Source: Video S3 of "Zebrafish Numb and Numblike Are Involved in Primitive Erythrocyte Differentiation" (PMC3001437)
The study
The authors inject zebrafish embryos at the 1- to 2-cell stage with an antisense morpholino that blocks translation of both numb and numblike, two known inhibitors of Notch signalling, and test whether these proteins have a role in primitive (embryonic) blood formation. Embryos injected with a standard morpholino that has no target in zebrafish serve as controls.

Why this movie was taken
It is one of a set of live recordings used to examine the blood flow in control and morpholino-injected embryos. It shows the mid-trunk of one living embryo at 48 hours post fertilization, injected with 0.8 pmol of the numb/numblike morpholino. Single panel, high-magnification bright-field video (Leica DM6000 B microscope); there is no fluorescent marker or stain in this view, so blood cells can be recognised only by their shape, contrast and movement. The exact fish line, frame interval, playback speed and scale are not stated. 30 frames, no printed clock or labels.

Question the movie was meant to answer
Are blood cells moving through the trunk of this injected embryo, and if so, how many and where?

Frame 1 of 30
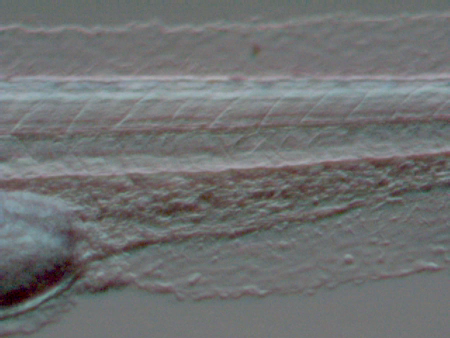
This 48-hour embryo has an organised trunk and early tail, but one still cannot show whether blood is moving. Slanting myosepta divide the axial muscle into segments, thin fin folds border the body above and below, and the refractile rounded mass is probably the posterior end of the yolk extension, which would put the head on that side. The main axial vessels should run just ventral to the notochord: the dorsal aorta, with the cardinal or caudal vein below it, within or along the coarse-textured ventral tissue.

In normal embryos of this age, the heart drives primitive erythrocytes, mostly born in the intermediate cell mass, tailward through the aorta and back through the vein. Numb and Numblike restrain Notch, so blocking their translation could release Notch signalling and disturb the formation or survival of these cells. The movie tests the outcome, circulating cells, rather than Notch activity itself.

Gross patterning looks preserved here, so any lack of blood would not simply reflect a missing trunk. I cannot pick out a definite erythrocyte: the ventral granularity could be mesenchyme, vessel wall or stationary blood cells. Only displacement along a vessel in later frames will identify flow, and empty vessels could also mean a weak heart or blocked vessels.

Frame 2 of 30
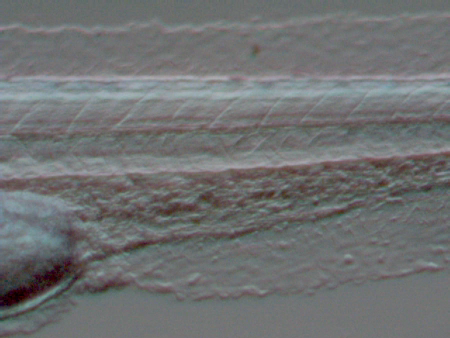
Blood cells are moving headward through the veins, but very few of them. Five small refractile bodies shift toward the yolk extension in this interval. Four lie in the caudal vein region just behind its end and move 0.2 to 0.3 of a muscle segment each, and one further toward the tail moves about 0.4 of a segment. Every shift runs toward the heart, which is the direction venous return should take, so this is carried flow rather than random flicker.

They are probably primitive erythrocytes, the main circulating cell at this age, although bright field cannot exclude a white cell. No cell shows in the strip under the notochord where the aorta should run.

The grain pattern around the moving cells stays put, so most of that texture is vessel wall, stroma or resident cells. In normal embryos crowded erythrocytes would reshuffle much of it. So few carriers suggest a shortage of circulating cells rather than a stopped circulation, but one interval cannot settle that.

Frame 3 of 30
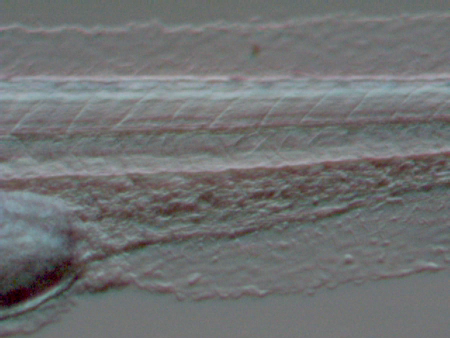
The same five blood cells keep drifting headward through the veins, so the earlier shifts were real flow. The cell further toward the tail covers about 0.6 of a segment, and the four near the end of the yolk extension move about 0.1 to 0.3 of a segment each. Such uneven speeds are expected in the caudal vein plexus, where blood divides among channels of different width and resistance.

A sixth body now appears in the strip directly under the notochord, above the yolk extension, where the dorsal aorta should run. It could be a cell arriving from the heart, but a single sighting gives no direction.

The surrounding grains remain fixed. Venous cells that keep advancing need a pressure difference to push them, so a fully stalled circulation no longer fits. What this embryo lacks so far is the crowd of cells, not all of the flow. Whether few erythrocytes formed or many were lost or held elsewhere is not shown.

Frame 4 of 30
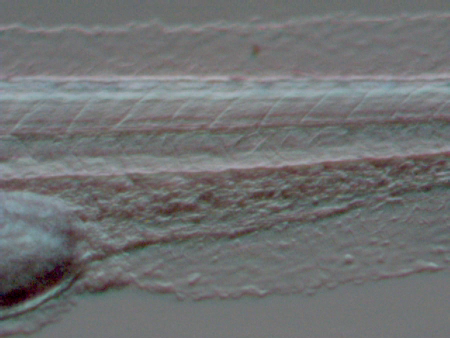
Venous blood cells continue headward toward the yolk extension. The cell further toward the tail advances about 0.2 of a segment, less than before, and two of the cells near the yolk extension have closed up until they almost touch. Cells entering one channel from different branches, or slowing at a narrow place, would bunch like this, but the vessel walls are not resolved well enough to choose.

The body seen under the notochord cannot be found with confidence here, so aortic traffic is still unproven. A cell carried quickly past may smear during the exposure and lose contrast.

In normal embryos, the tissue behind the yolk extension holds the caudal vein plexus and the posterior blood-forming region, where stromal, endothelial and resident blood cells stay put. The still grains are probably partly such tissue, so they do not by themselves show erythrocytes that formed and then stalled. Nothing here reports Notch activity.

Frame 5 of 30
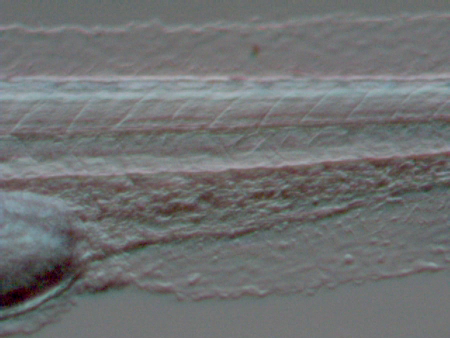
A blood cell now appears to be travelling tailward through the dorsal aorta. The body first seen under the notochord two frames ago lies about 1.4 segments further toward the tail, still in the same strip. That would be faster than any venous cell here, as expected where the heart delivers blood directly, although the missing middle position leaves the link provisional.

The veins keep working as well. The cell further toward the tail moves about 0.2 of a segment headward, and the two bunched cells advance together and can no longer be separated. Two others are close to the end of the yolk extension, where returning blood leaves this view.

Opposite movement in the two vessel beds points to an open circuit with few cells in it, rather than a blocked or motionless one. The fixed grains elsewhere still look like wall and stroma.

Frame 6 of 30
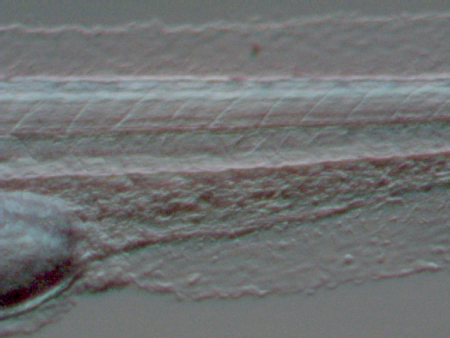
The aortic cell moves on tailward by about 0.6 of a segment, which confirms that blood is flowing away from the heart beneath the notochord. In the veins the bunched pair, another cell near the end of the yolk extension, and the cell further toward the tail all move headward by only about 0.1 to 0.15 of a segment.

The venous cell that was nearest the end of the yolk extension is no longer visible. It has probably passed headward beside the yolk, where the overlying yolk hides small cells.

The faster arterial and slower venous movement fits normal plumbing: blood from one aorta spreads into a wide, branching venous bed and slows. The vessels are therefore at least partly open and the heart is probably pumping. That shifts the likely fault toward too few circulating cells, though this movie does not show how the shortage arose.

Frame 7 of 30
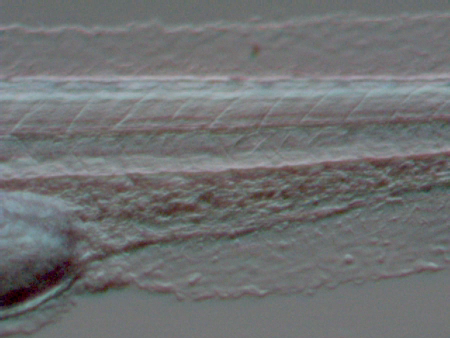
The aortic cell speeds up, covering a full segment tailward, compared with about 0.6 of a segment in the previous interval. A change of pace like this is what a cell pushed by heartbeats would show, but with one cell it could also be uneven frame spacing.

The venous cells also move further than before. The cell further toward the tail covers about 0.3 of a segment, the bunched pair about 0.2, and a cell ahead of them about 0.2, all headward. Both beds picking up pace together fits either a shared pulse or uneven timing.

The narrow passage between notochord and yolk extension should carry all this traffic, yet no crowd of cells shows there and its grains remain fixed. The circulation is running with isolated cells instead of a stream.

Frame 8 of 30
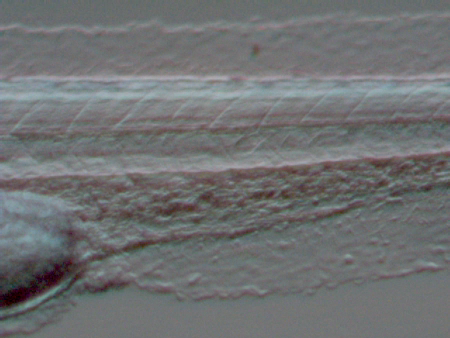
The first aortic cell travels another full segment tailward, and a second now enters the aorta above the yolk extension. The two are almost four segments apart, where a normal aorta at this age would carry cells packed close together.

In the veins, the bunched pair has almost stopped a little behind the end of the yolk extension, while the cell further toward the tail still advances about 0.2 of a segment and another slips past the pair toward the yolk. Flow therefore continues around the pair, and the hold-up is local. The pair may be wedged at a branch point, resting against the wall or briefly adherent.

The other grains neither move nor rock, so they are better read as fixed stroma and vessel wall than as a large pool of loose, trapped erythrocytes.

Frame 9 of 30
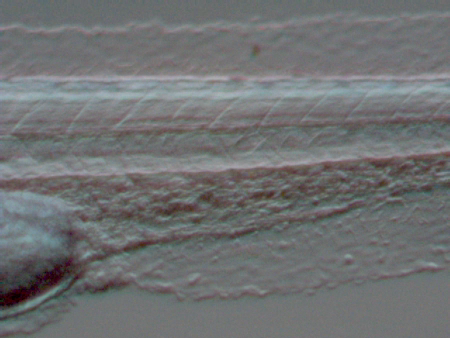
Two blood cells now run tailward through the aorta together, the leading one by about 1.1 segments and the following one by about 0.8. Finding two at different places along the same strip confirms that this is a perfused dorsal aorta.

A new cell enters the veins from the tail, so the venous bed is being resupplied from beyond this view. The bunched pair begins to separate: one cell moves headward while the other stays in place, so they were only briefly held together. The cell that slipped past them is gone from view at the yolk extension.

In normal embryos the hindgut and pronephric ducts also converge near the end of the yolk extension, so some still grains there probably belong to their walls. The circuit is complete enough to carry cells both ways, but sparsely loaded.

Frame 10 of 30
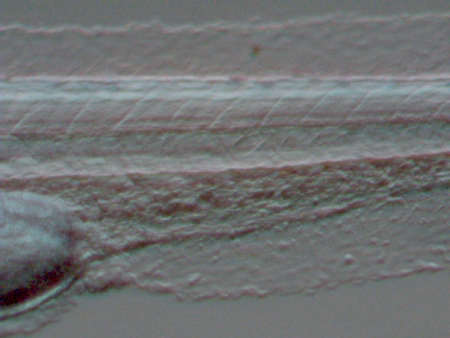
Both aortic cells slow together, each covering only about 0.6 of a segment after 1.1 and 0.8 in the previous interval. They are more than four segments apart, so a shared change of pace means the driving flow itself varied, as it would between heartbeats, unless the frames are unevenly spaced.

The leading aortic cell now passes directly dorsal to the venous cell coming the other way. This crossing separates the two vessel beds clearly: the tailward lane lies just under the notochord and the headward lane nearer the ventral border.

The newest venous cell moves about half a segment headward, another about a quarter, and the cell that had been held near the yolk extension shifts only slightly. Six cells are in view, far short of a stream. Cells out of focus could be missed, but dense flow could not.

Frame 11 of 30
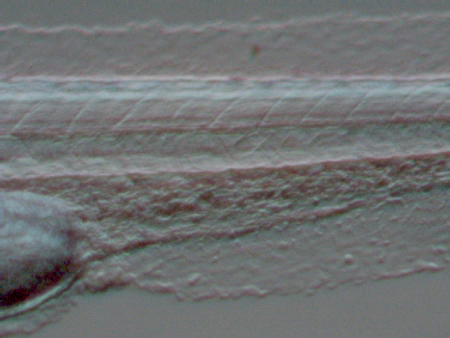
Both aortic cells speed up together to about one segment each, after slowing together in the previous interval. That shared rhythm along the vessel fits pulsatile pumping.

The venous cells also continue headward. The newest covers about 0.7 of a segment and the long-tracked one about 0.4, while the two that had been bunched near the yolk extension now move separately at about 0.2. The venous hold-up has therefore cleared without blocking the channel.

The intersegmental vessels give a different picture. In normal embryos of this age they rise from the aorta between segments, and open ones carry erythrocytes in single file. No cell moves along them or along the dorsal vessel here. With so few cells in the aorta, none may have entered a side branch, or those vessels may be poorly perfused. The movie cannot separate these, because plasma alone would be invisible.

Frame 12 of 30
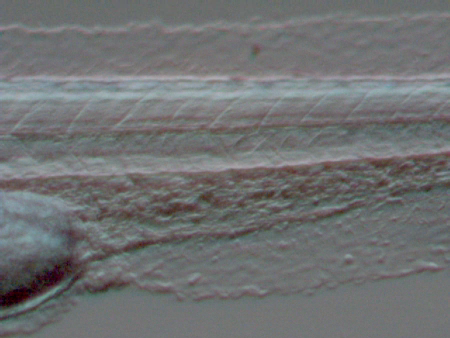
The two aortic cells slow together again, to about 0.7 of a segment each, so fast and slow intervals have now alternated for both. A heartbeat of about two frames would produce this, though sampling this coarse could disguise the true rate, and uneven frame spacing would also add a shared change.

In the veins the newest cell and the long-tracked one advance about 0.2 to 0.4 of a segment headward, and one of the former pair nears the end of the yolk extension. The venous cells remain much slower than the aortic ones.

In normal embryos at 48 hours the heart beats roughly two to three times a second. If one beat does span two frames, these twelve frames cover only a few seconds, long enough for crowded flow to be unmistakable. Instead only two cells are in the aorta, so the shortage is of cells rather than of movement.

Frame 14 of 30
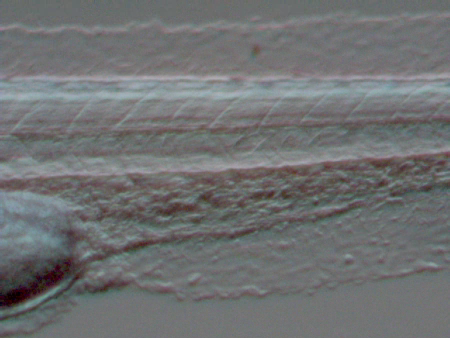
The leading aortic cell reaches the tail edge of the view, having crossed about nine segments in eleven intervals, while the second follows at about one segment per frame. The heart is therefore probably moving what blood there is along the whole aorta shown.

A third cell has joined the headward lane from the tail, behind two that continue to advance at about 0.2 to 0.6 of a segment per frame. One of the cells delayed earlier near the yolk extension has left view there.

In other studies, zebrafish with no visible circulating red cells can live for many days (PMC509301), so this trunk's sound muscle, notochord and fin folds do not require a normal red cell count. Movement in both directions now argues against heart failure or a blocked main circuit as the chief reason for the sparse traffic. Too few circulating erythrocytes fits better.

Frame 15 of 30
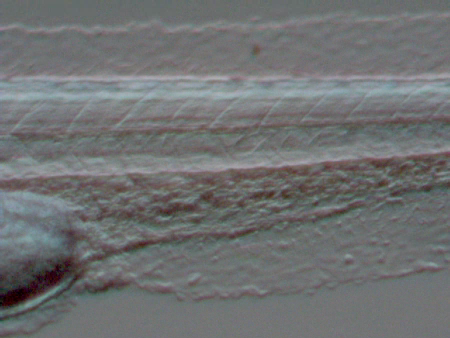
Four blood cells move headward through the veins while only one faint cell can be placed in the aorta, at about its expected position. The leading aortic cell has gone tailward out of view. More cells are visible in the veins mainly because they move slowly and stay longer, so this imbalance does not mean that blood is accumulating there.

Three venous cells advance by about 0.3 to 0.6 of a segment, and the last of the pair delayed near the yolk extension by about 0.1.

The control embryo from the same study, filmed the same way, shows an aorta filled with streaming cells, branched venous streams and cells in several intersegmental vessels. The optics can therefore show normal flow, and the shortage belongs to this embryo. Morpholinos usually reduce translation rather than abolish it, so a remnant of circulating erythrocytes is plausible. One embryo still cannot establish the cause.

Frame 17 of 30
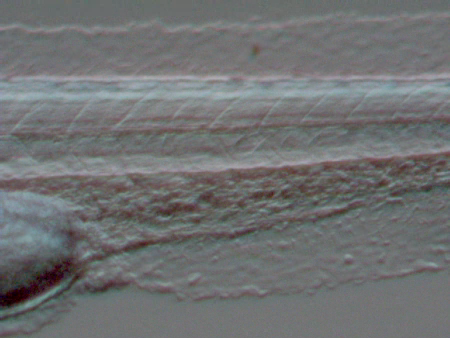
Two more blood cells have entered the aorta above the yolk extension, following the earlier one, which is now nearing the tail edge of the view. The aorta holds three widely separated cells, so delivery continues in ones and twos rather than as a packed stream.

The headward lane carries three cells that remain in view. The front one covers about 0.9 of a segment over these two intervals, the next only about 0.3, and the third about one segment, so the third is closing on the slow one. Different speeds in one bed fit a plexus with channels of different width, or a cell brushing the wall. The last cell of the earlier pair was seen near the yolk extension and then left view.

Erythrocytes could also be pooled over the yolk or near the heart, so a haemoglobin stain of the whole embryo would separate pooling from a true shortage.

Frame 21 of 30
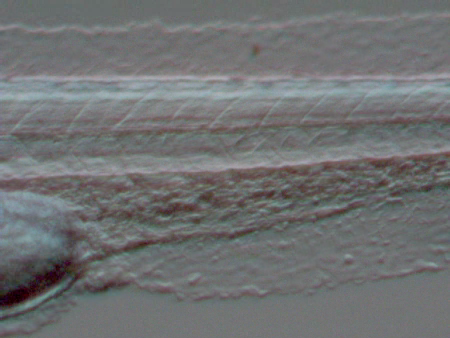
Aortic delivery continues: the cell nearest the tail leaves view, two behind it run about three segments further tailward, and another enters above the yolk extension. The front venous cell moves about 1.2 segments headward, toward the yolk.

In the middle of the venous bed, one cell slows almost to a stop and the cell behind it passes it. They overlap around the passing point, so which is which could have switched, but one clearly goes on while one stays. Flow around a halted cell means that it is held locally, by the wall, a branch point or adhesion, rather than by a closed vein. It could be an erythrocyte, or a white cell, which attaches more readily.

In other zebrafish work, Notch helps keep intersegmental vessels arterial (PMC6294260), so releasing it could affect vessels too. Here the main aorta and venous bed conduct cells in the proper directions, which weakens gross vessel failure as the explanation.

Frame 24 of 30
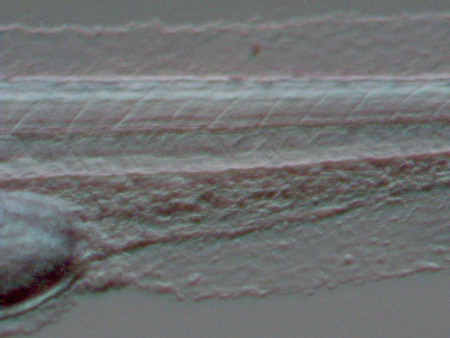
Three blood cells travel tailward in the aorta, each advancing about two segments over these three intervals. Their regular spacing and similar speed show an open vessel under steady drive.

The venous cell that had slowed now stays almost motionless, while the cell that passed it moves about 0.7 of a segment further headward. The front venous cell is close to the end of the yolk extension. The halted cell is therefore an exception within a moving bed.

In normal embryos, primitive erythroblasts enter circulation at about 24 to 25 hours and mature there over the following days (PMC5003831), so nearly all circulating red cells at 48 hours belong to this first wave. A shortage arising early would still show now. With flow present, a primitive blood defect becomes the more plausible explanation, but the movie cannot show when cells were lost, or that they formed. Staining gata1 before circulation begins would test this.

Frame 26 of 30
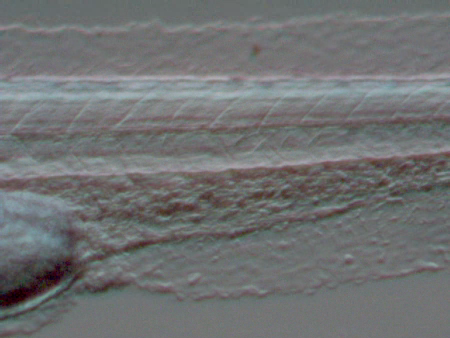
The halted venous cell begins to creep headward again, so it was only temporarily held. A new cell enters the veins from the tail, the one that passed the halted cell moves about half a segment further, and the front cell reaches the end of the yolk extension and is lost from view, having crossed about seven segments since the first frame.

Three aortic cells continue tailward, fast in the first interval, about one segment, and slow in the second, about half. The new venous cell keeps nearly the same pace as it continues, so uneven frame spacing is a less likely cause of the aortic rhythm than the heartbeat.

Sparse cells in a working circuit still do not show that released Notch caused the shortage. Morpholinos can activate p53 off-target (PMC1877875), which a standard control does not exclude. Rescue with numb mRNA that the morpholino cannot bind, or with a gamma-secretase inhibitor, would test the route.

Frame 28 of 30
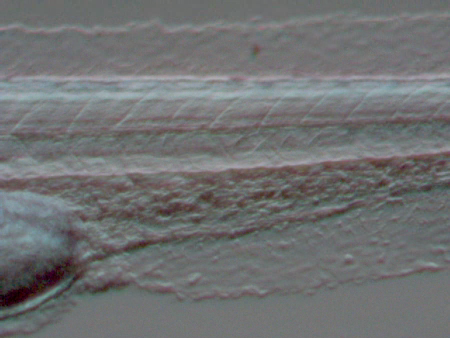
The circuit keeps carrying single cells both ways. One aortic cell leaves at the tail side, two continue tailward and another enters above the yolk extension. The previously halted venous cell moves about 0.3 of a segment headward, and the newest venous cell about 1.1 segments.

The pause and release of one cell, with others passing, leaves local interaction with the vessel wall or a branch as the likely cause. It says little about overall cell number, because only this cell was held for long.

Released Notch signalling is also not the only way that losing Numb could act. In other systems, Numb helps internalise and recycle adhesion proteins, can stabilise p53, and can alter Hedgehog signalling, which it promotes at cilia in some cells (PMC11045789). Its loss could change survival of blood precursors or their entry into the vessels. The sparse but moving cells fit any of these, and fit general weak flow less well.

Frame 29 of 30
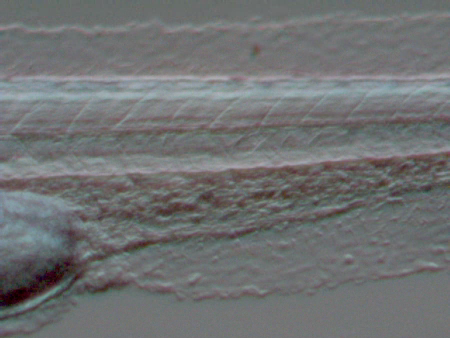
Three blood cells still travel tailward in the aorta and four headward in the veins, including one just entering from the tail, so sparse circulation has lasted throughout. Over the recording about six distinct aortic transits and nine venous ones can be counted. Some may be the same cell returning after a loop through the tail.

The aortic cells speed up again, to about 0.9 of a segment on average, after a slow interval of about half a segment. The formerly halted venous cell now moves about 0.4 of a segment, fully back in the flow.

The trunk muscle has stayed still, which could be rest or anaesthesia, which the background does not mention. In other zebrafish work, tricaine lowers heart rate and reduces blood flow (PMC6294260), so controls need the same treatment. Slower flow would not remove erythrocytes already formed, however, and the cells here keep moving.

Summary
This numb/numblike morpholino embryo has a working circulation that carries very few blood cells. At frame 1 its trunk was organised, with slanting myosepta, notochord, fin folds and the end of the yolk extension. From frame 1 to frame 8 four cells in the veins behind the yolk extension crept headward, two of them bunching and pausing, while one came along the vein from further tailward. From frame 3 onward cells also passed tailward through the dorsal aorta just under the notochord, singly and widely spaced, at about 0.8 of a muscle segment per frame. Venous cells were slower, typically about 0.2 to 0.6 of a segment per frame. The aortic cells sped up and slowed down together, often in alternate frames, which fits heartbeats, although the true rate and elapsed time cannot be given. One venous cell nearly stopped from about frame 20 to 24 while another passed it, then moved on by frame 29. The fixed texture between the moving cells is probably vessel wall, stroma and resident cells. Frame 30 only repeats frame 29.

The proposed cause, excess Notch signalling after loss of Numb and Numblike that reduces primitive blood, is a hypothesis this movie does not test.

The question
Yes: blood cells move through this trunk, but only about five to seven are in view at most times. I count about six tailward transits in the aorta and nine headward in the caudal vein region, some of which may be one cell seen twice. None moves in the intersegmental vessels or the dorsal vessel. The control embryo from the same study shows an aorta packed with streaming cells, crowded venous channels and cells in several intersegmental vessels; moving spots per frame were about twelve times more numerous there, which is a rough figure because crowded cells merge. Another embryo given the same morpholino dose showed no moving cell by the same test, so this embryo is an intermediate case. Continued flow in both directions argues against a stopped heart or closed main vessels, and favours too few circulating cells. It does not show whether those cells never formed, died or are held elsewhere, and single embryos do not establish how often the effect occurs.

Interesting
1. The trunk has almost no melanophores, whereas the control embryo filmed at the same age has a row of dark patches along the back. The other filmed morphant also lacks that row. Pigment blocking or an unpigmented line is therefore unlikely if both groups were treated alike, and delay, toxicity or a neural crest effect remain. I am confident in the difference between these films, not in its cause. Staging, then staining for mitfa and dct with mRNA rescue, would test it.

2. The fin-fold margins are jagged, while the control's are smooth; the other morphant's dorsal margin is also uneven. In zebrafish moonshine mutants, which lose red cells, a jagged fin fold accompanies the anaemia, and a weaker allele keeps 10 to 100 circulating cells at 48 hours against about 3,000 in wild type (PMC509301). A shared fault in blood and fin mesenchyme is one possibility here; defective adhesion or toxicity is another. My confidence is low. Fin mesenchyme markers, cell death staining and mRNA rescue would help.

3. One venous cell paused for several frames while others passed. It may have caught at a branch, touched the wall or been an adherent white cell. I favour a brief local hold-up, with moderate confidence. A gata1 reporter with a myeloid and a kdrl reporter would identify the cell and the channel.

